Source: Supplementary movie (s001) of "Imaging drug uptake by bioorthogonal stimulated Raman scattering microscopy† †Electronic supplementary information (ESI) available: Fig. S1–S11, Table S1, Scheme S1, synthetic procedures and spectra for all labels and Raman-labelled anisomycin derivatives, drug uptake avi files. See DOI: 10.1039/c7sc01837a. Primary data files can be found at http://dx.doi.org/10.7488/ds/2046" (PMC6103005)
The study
The authors attach small alkyne labels to anisomycin, an inhibitor of protein synthesis, and use stimulated Raman scattering (SRS) microscopy to look for the labelled drug in human SKBR3 breast cancer cells.

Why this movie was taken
It is one of two time-lapses of live SKBR3 cells, one with the labelled drug BADY-ANS and one with unlabelled anisomycin (ANS) as control, at equivalent doses (10 µM, added at 0 min for BADY-ANS). The file does not say which; it may be the ANS control, but this is unsure. There is one greyscale panel and no fluorescent marker. The microscope is tuned to 2219 cm⁻¹, the alkyne vibration of BADY-ANS, in a spectral region where cell molecules give little Raman signal; non-Raman background can also appear. One image per minute up to 60 min; the printed clock runs from 2 to 60 min in the usable frames. Scale bar probably 10 µm, as in the related figure.

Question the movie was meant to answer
Does the signal at 2219 cm⁻¹ change over the hour after drug addition, and if so, when and where?

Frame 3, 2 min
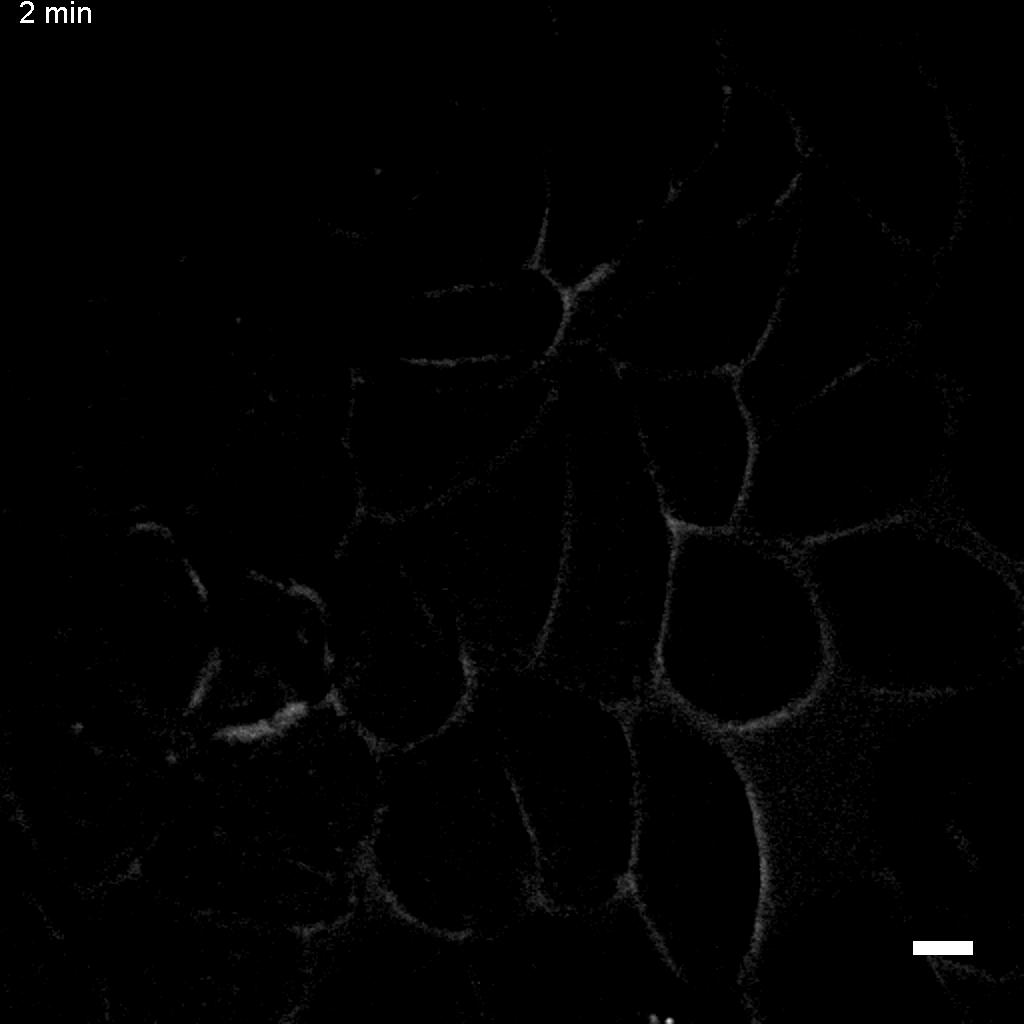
SKBR3 cells are epithelial breast cancer cells that grow as islands, their neighbours pressed together along shared borders. Anisomycin enters such cells and is known to bind the large ribosomal subunit at the peptidyl transferase centre, halting protein elongation. Because ribosomes fill the cytoplasm and stud the endoplasmic reticulum, a labelled inhibitor could gather inside the cell body. The experiment asks whether alkyne signal builds up there within an hour. BADY-ANS should be able to produce it, whereas unlabelled ANS should not.

At 2 min the cells hold no detectable alkyne signal: their interiors, cytoplasm and nucleus alike, are dark. They appear instead as empty outlines, packed into a sheet with neighbours meeting at three-cell corners. The weak signal lies along cell borders and as a haze in a cell-free gap, with one thicker stretch at a contact in the lower left cluster. This is probably non-Raman background from edges where refractive index changes, and from medium between cells; drug at the membrane cannot be excluded, but 10 µM in the medium would probably be too dilute to see. The dark interiors fit either the ANS control or labelled cells that have not yet accumulated enough drug, so this frame serves as the baseline.

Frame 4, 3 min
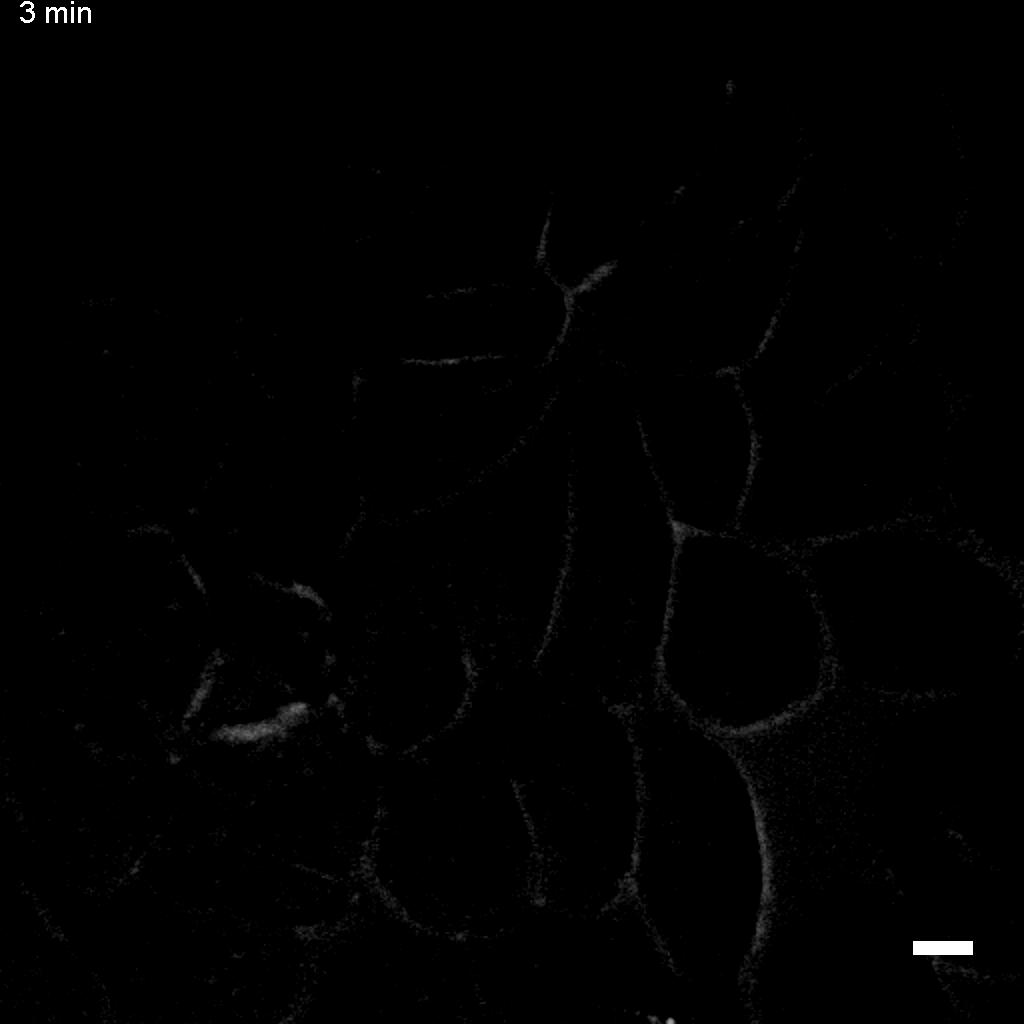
The SKBR3 cells show no sign of drug uptake between 2 and 3 min: cytoplasm and nuclei stay as dark as at baseline, and the cells keep the same neighbours and shapes. An empty interior this early does not separate unlabelled ANS from BADY-ANS that has entered but is still below the detection limit. Ribosomes could already be binding drug without enough alkyne gathering in one place to be seen.

Most cell borders and the haze in the cell-free gap fade markedly, the haze by about half, while the thick contact in the lower left cluster dims much less. If drug were leaving the medium or membranes for the cytoplasm, the interiors should eventually gain signal, and they have not. A loss shared by most borders and the medium within one minute is more probably a shift in focus or background level, which fits the earlier reading of the outlines as largely non-Raman, though one minute's change cannot prove it.

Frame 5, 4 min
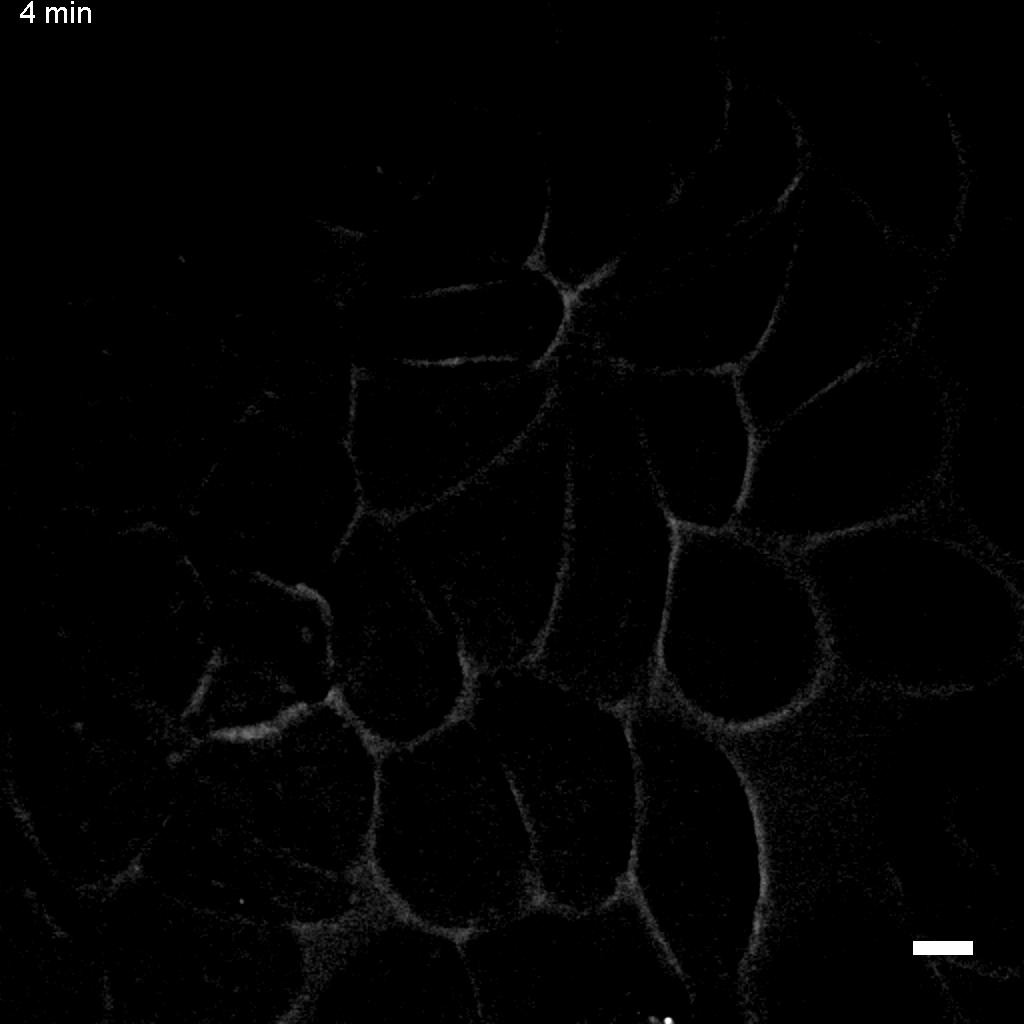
The SKBR3 cells still show no clear drug build-up at 4 min, but the spaces around them have brightened. Borders strengthen across most of the sheet, outlines lost in the dark a minute ago reappear, and the haze in the cell-free gap rises too. Cell interiors gain at most a sparse speckle in a few cells, too close to noise to call uptake.

The signal widens into wedges at three-cell corners and merges with the gap haze, so part of the outline probably comes from medium filling the clefts between neighbours, not from membrane alone. Water has a weak, broad Raman band near this frequency, which could make medium brighter than the drier cytoplasm. The thick lower left contact does not brighten with the rest, so a focus shift is more likely than a uniform gain change. Drug arriving in the clefts is possible, but the fade and return within two minutes argue against steady accumulation.

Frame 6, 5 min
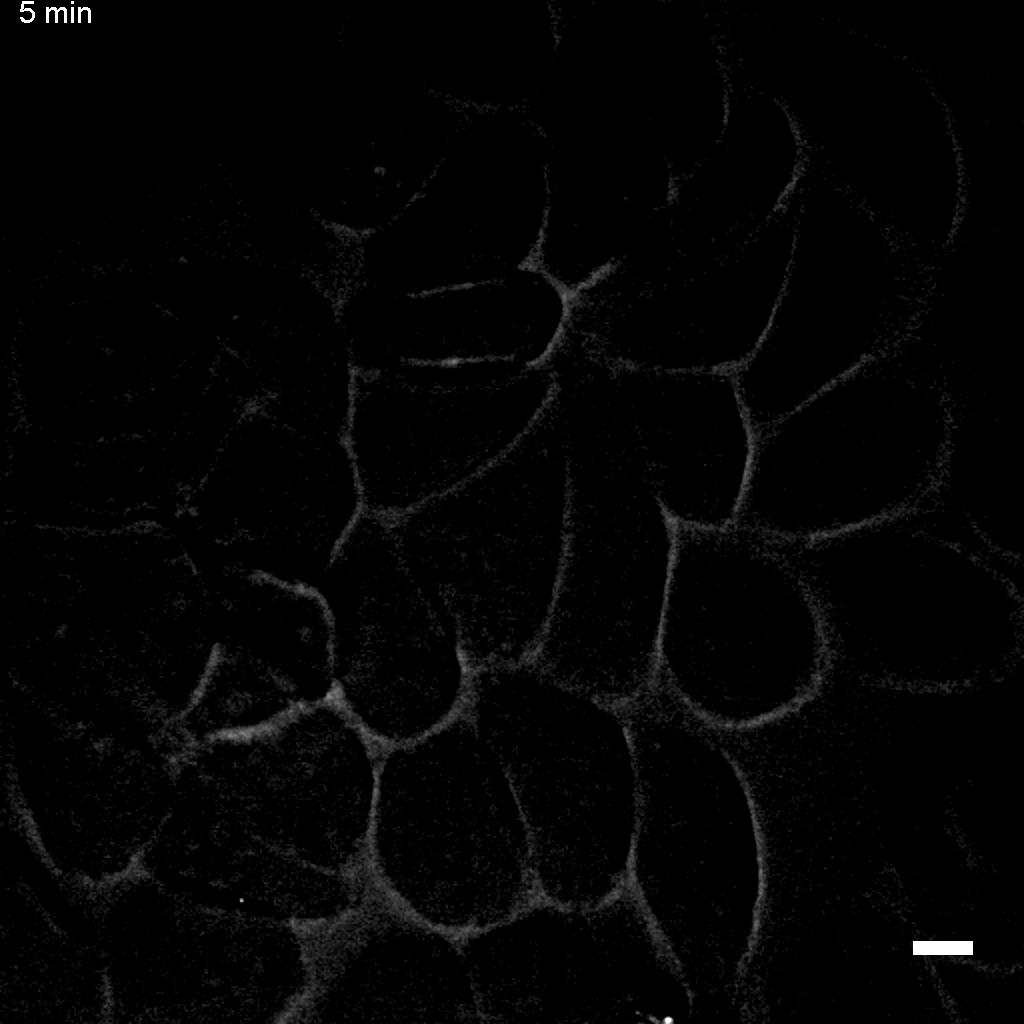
The SKBR3 cells on the left side of the sheet now show a faint, grainy signal in their interiors, clearest around the thick lower left contact, but this is not yet convincing drug uptake. The grain has no cytoplasmic pattern and does not outline a dark nucleus, as drug held on ribosomes or endoplasmic reticulum might. It also rises together with the clefts around these cells, where wedges at cell corners fill in and borders missing at 4 min appear.

The rise is uneven: the left of the sheet about doubles in signal, whereas the large cell-free gap on the right loses more than half of its haze, and the thick contact gains only slightly. Drug spreading through well-mixed medium should not fill one side and leave the other, so a slight tilt or drift of the focal plane is more likely, though a low early uptake could hide beneath it. A second minute of rising signal weakens my argument from the earlier fade and return; sustained interior gain would now be the useful test. Cell shapes and neighbours are unchanged.

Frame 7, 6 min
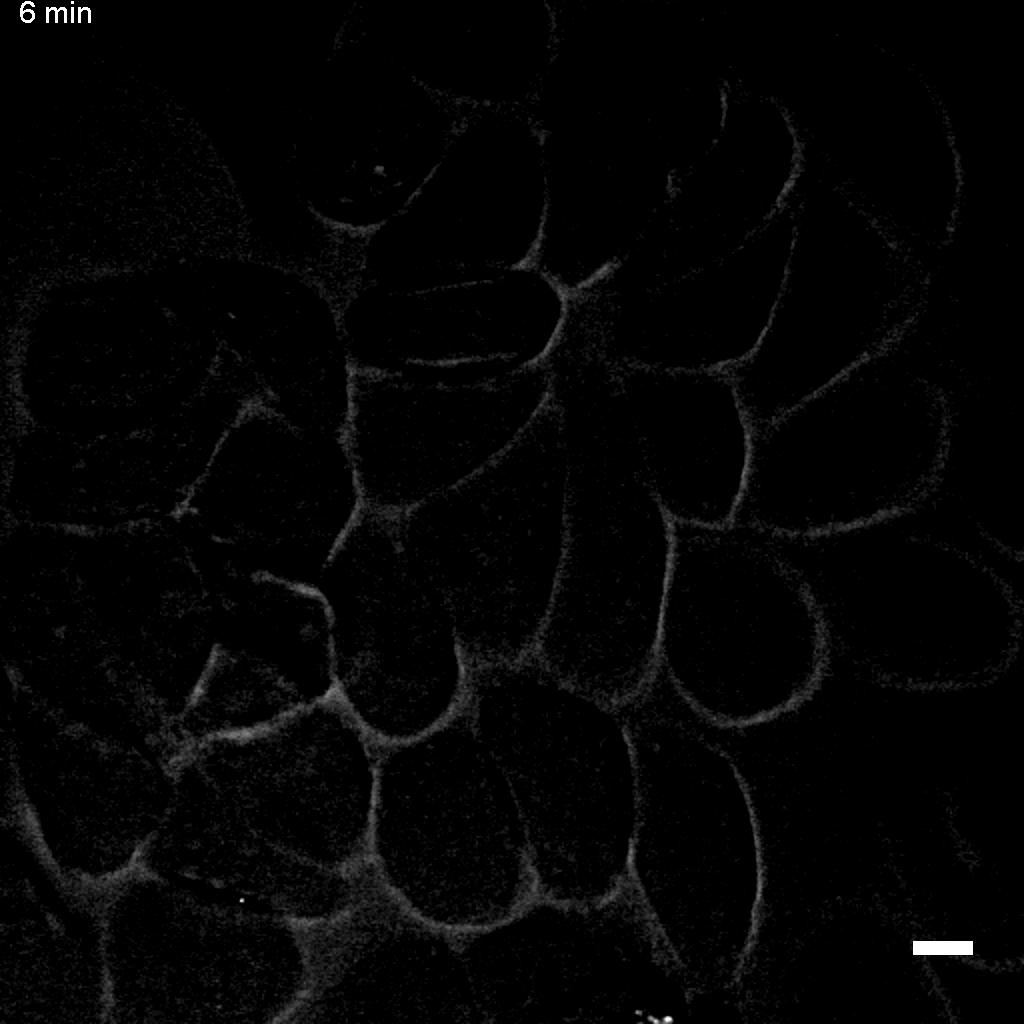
The SKBR3 cells still show no convincing drug uptake at 6 min; the clearest gain is outside them. Medium along the upper left edge of the island now glows faintly, so a large cell there stands out as a dark silhouette with a complete rounded margin, and the clefts below the lower left cluster also fill in. Drug held on ribosomes would do the reverse, lighting cytoplasm against a dimmer surround. Medium brighter than cells supports a water or other non-Raman background.

The lower left cells keep their interior grain, perhaps slightly stronger, but it still outlines no nucleus, and most other cells remain dark. The right-hand gap dims further as the left brightens, which favours a drifting or tilting focal plane over drug spreading through the medium. A few puncta stand out more in a cell at the top of the island; one was visible at 5 min, so they are probably vesicles or lipid droplets coming into focus, though their content is unknown. The cells keep their neighbours and overall shapes.

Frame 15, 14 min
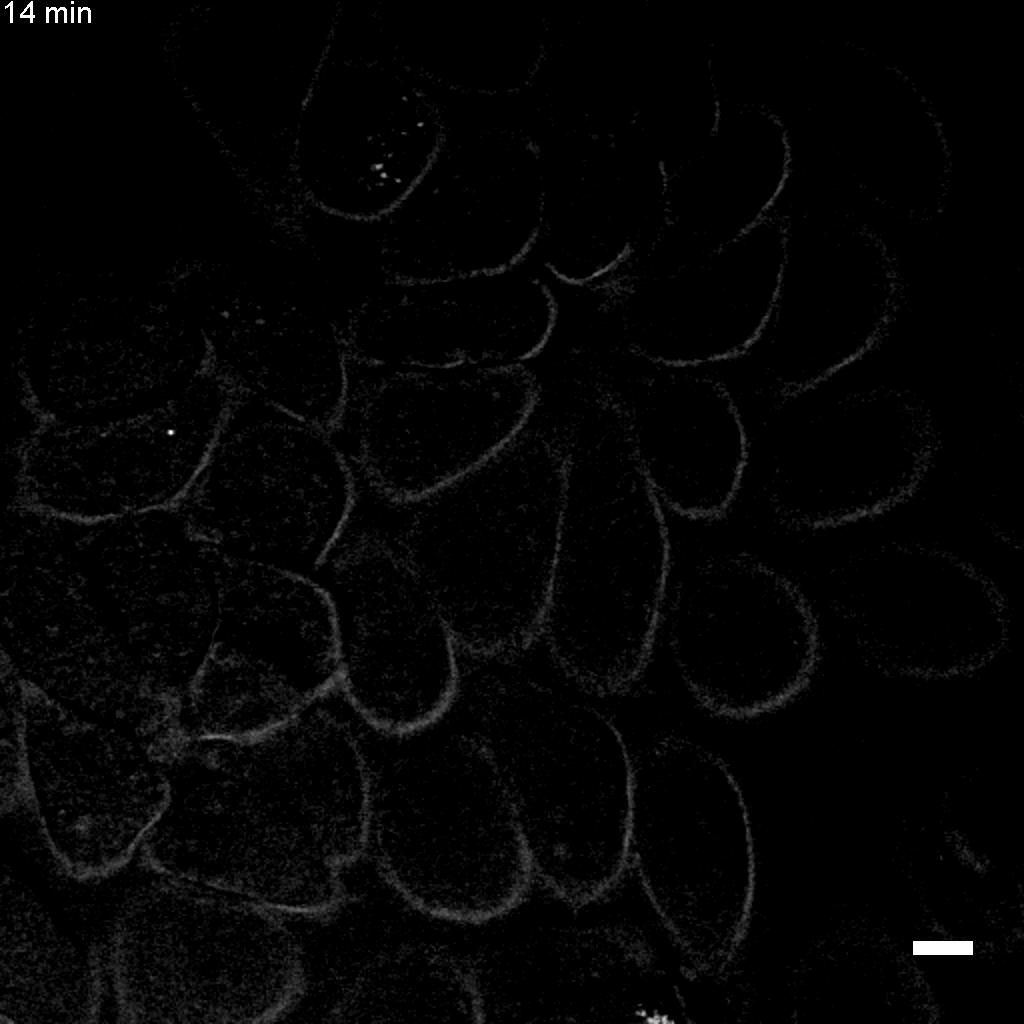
The SKBR3 cells show faint grain in more interiors than at 6 min, mainly in the left and central parts of the island, but no progressive drug build-up. The grain is present by 10 min and then levels off or weakens slightly by 14 min. It still marks out no nucleus, so slow loading onto ribosomes is not evident.

The clearest change is between cells: clefts and corner wedges have darkened, leaving separate, rounded margins. This probably reflects a different focal plane through the cells, though some real rounding is possible. Dark clefts weaken my water explanation, since medium should glow at any depth. Many margins are now brightest along one side, which favours a refractive-edge background over drug coating the whole membrane.

The top cell now shows a cluster of puncta, largely holding its place from 10 min. These are probably vesicles or lipid droplets; drug trapping is possible, but few other cells show them.

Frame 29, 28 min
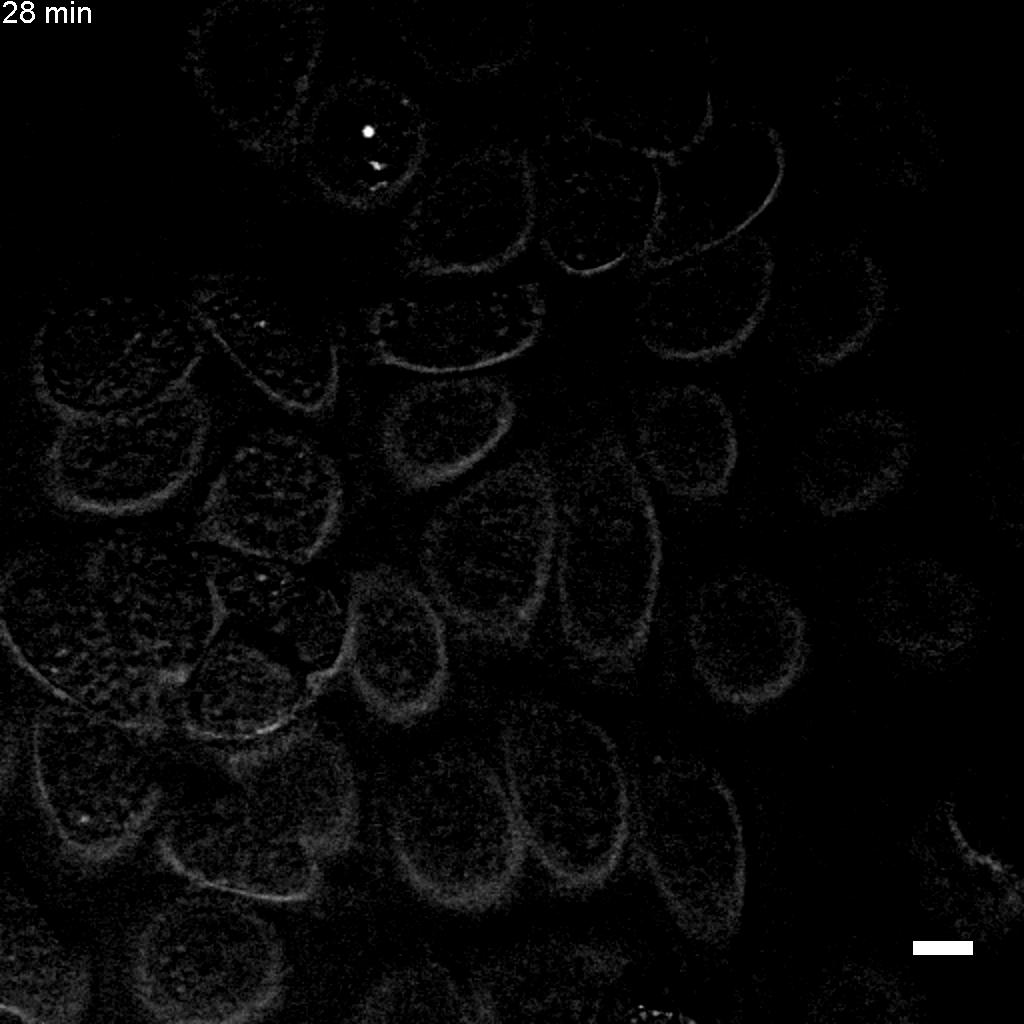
The SKBR3 cells now carry more signal inside than the medium around them, the reverse of the silhouette at 6 min. Interior grain is stronger and coarser than at 14 min, especially on the left, so my earlier levelling-off was only temporary. It climbs unevenly to a high at 27 min, then the whole field, margins included, drops by about a third at 28. Interior gain over many minutes is what slow BADY-ANS uptake would produce, but the grain is weak, uneven between cells and outlines no clear dark nucleus, so cytoplasmic loading is unproven.

The cells also show smaller, rounder profiles with broader margins and wider gaps; an isolated round cell on the right narrows from about 12 to 9 µm in radius if the bar is 10 µm. An optical section nearer their sloping tops would probably explain this, and could alter the grain too; shrinkage or rounding under blocked protein synthesis or laser stress is possible.

From about 20 min the top cell holds a bright round body, roughly 2 µm across, above its older puncta, while a lone spot in a left-hand cell, brightest at 14–19 min, fades away. Lipid droplets or absorbing granules at different heights are likelier than drug.

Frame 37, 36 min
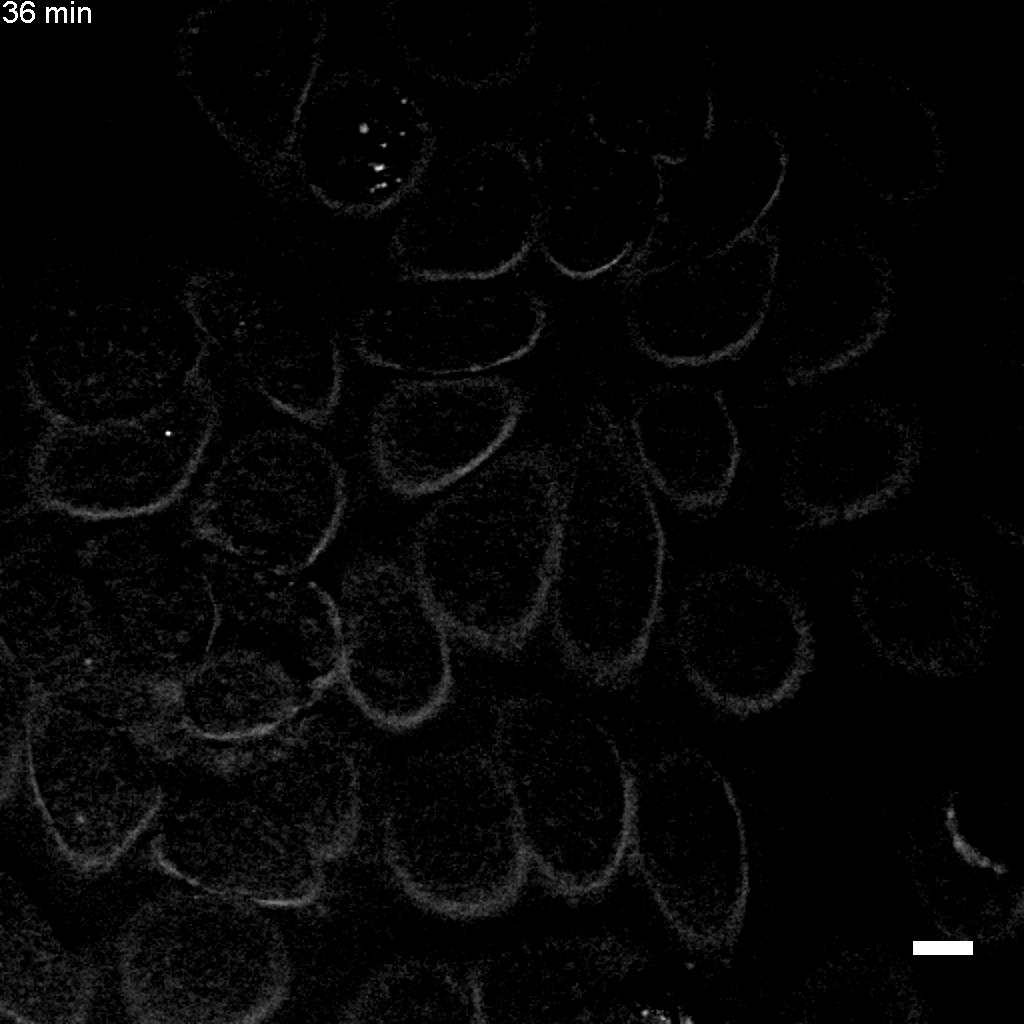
The SKBR3 cells do not go on filling with signal: the interior gain I noted at 28 min falls away by 36 min, so it now looks less like drug loading. The path is not smooth. Signal recovers to 31 min, drops by about a third at 32, partly recovers by 35 and drops again at 36. The drops at 32 and 36 strike margins and interiors in every part of the island together, and profiles widen slightly at each, so they probably reflect steps in focus. Anisomycin binding is reversible, since the drug dissociates from ribosomes (PMC7490009), but cells bathed in steady drug should not empty and refill together within minutes.

The cells narrow a little further to about 31 min, then widen, with crisper margins and several neighbours moving closer or touching again. This weakens my suggestion of shrinkage or rounding under translation block or laser stress. A section nearer the cells' wider middles would probably explain both the size and the signal.

The top cell's bright round body fades sharply after 35 min, while more puncta show beside it. The lone spot in the left-hand cell, bright at 14–19 min and then lost, returns from 35 min in the same place as the cells widen. Lipid droplets or granules fixed at different heights would do this as the section moves.

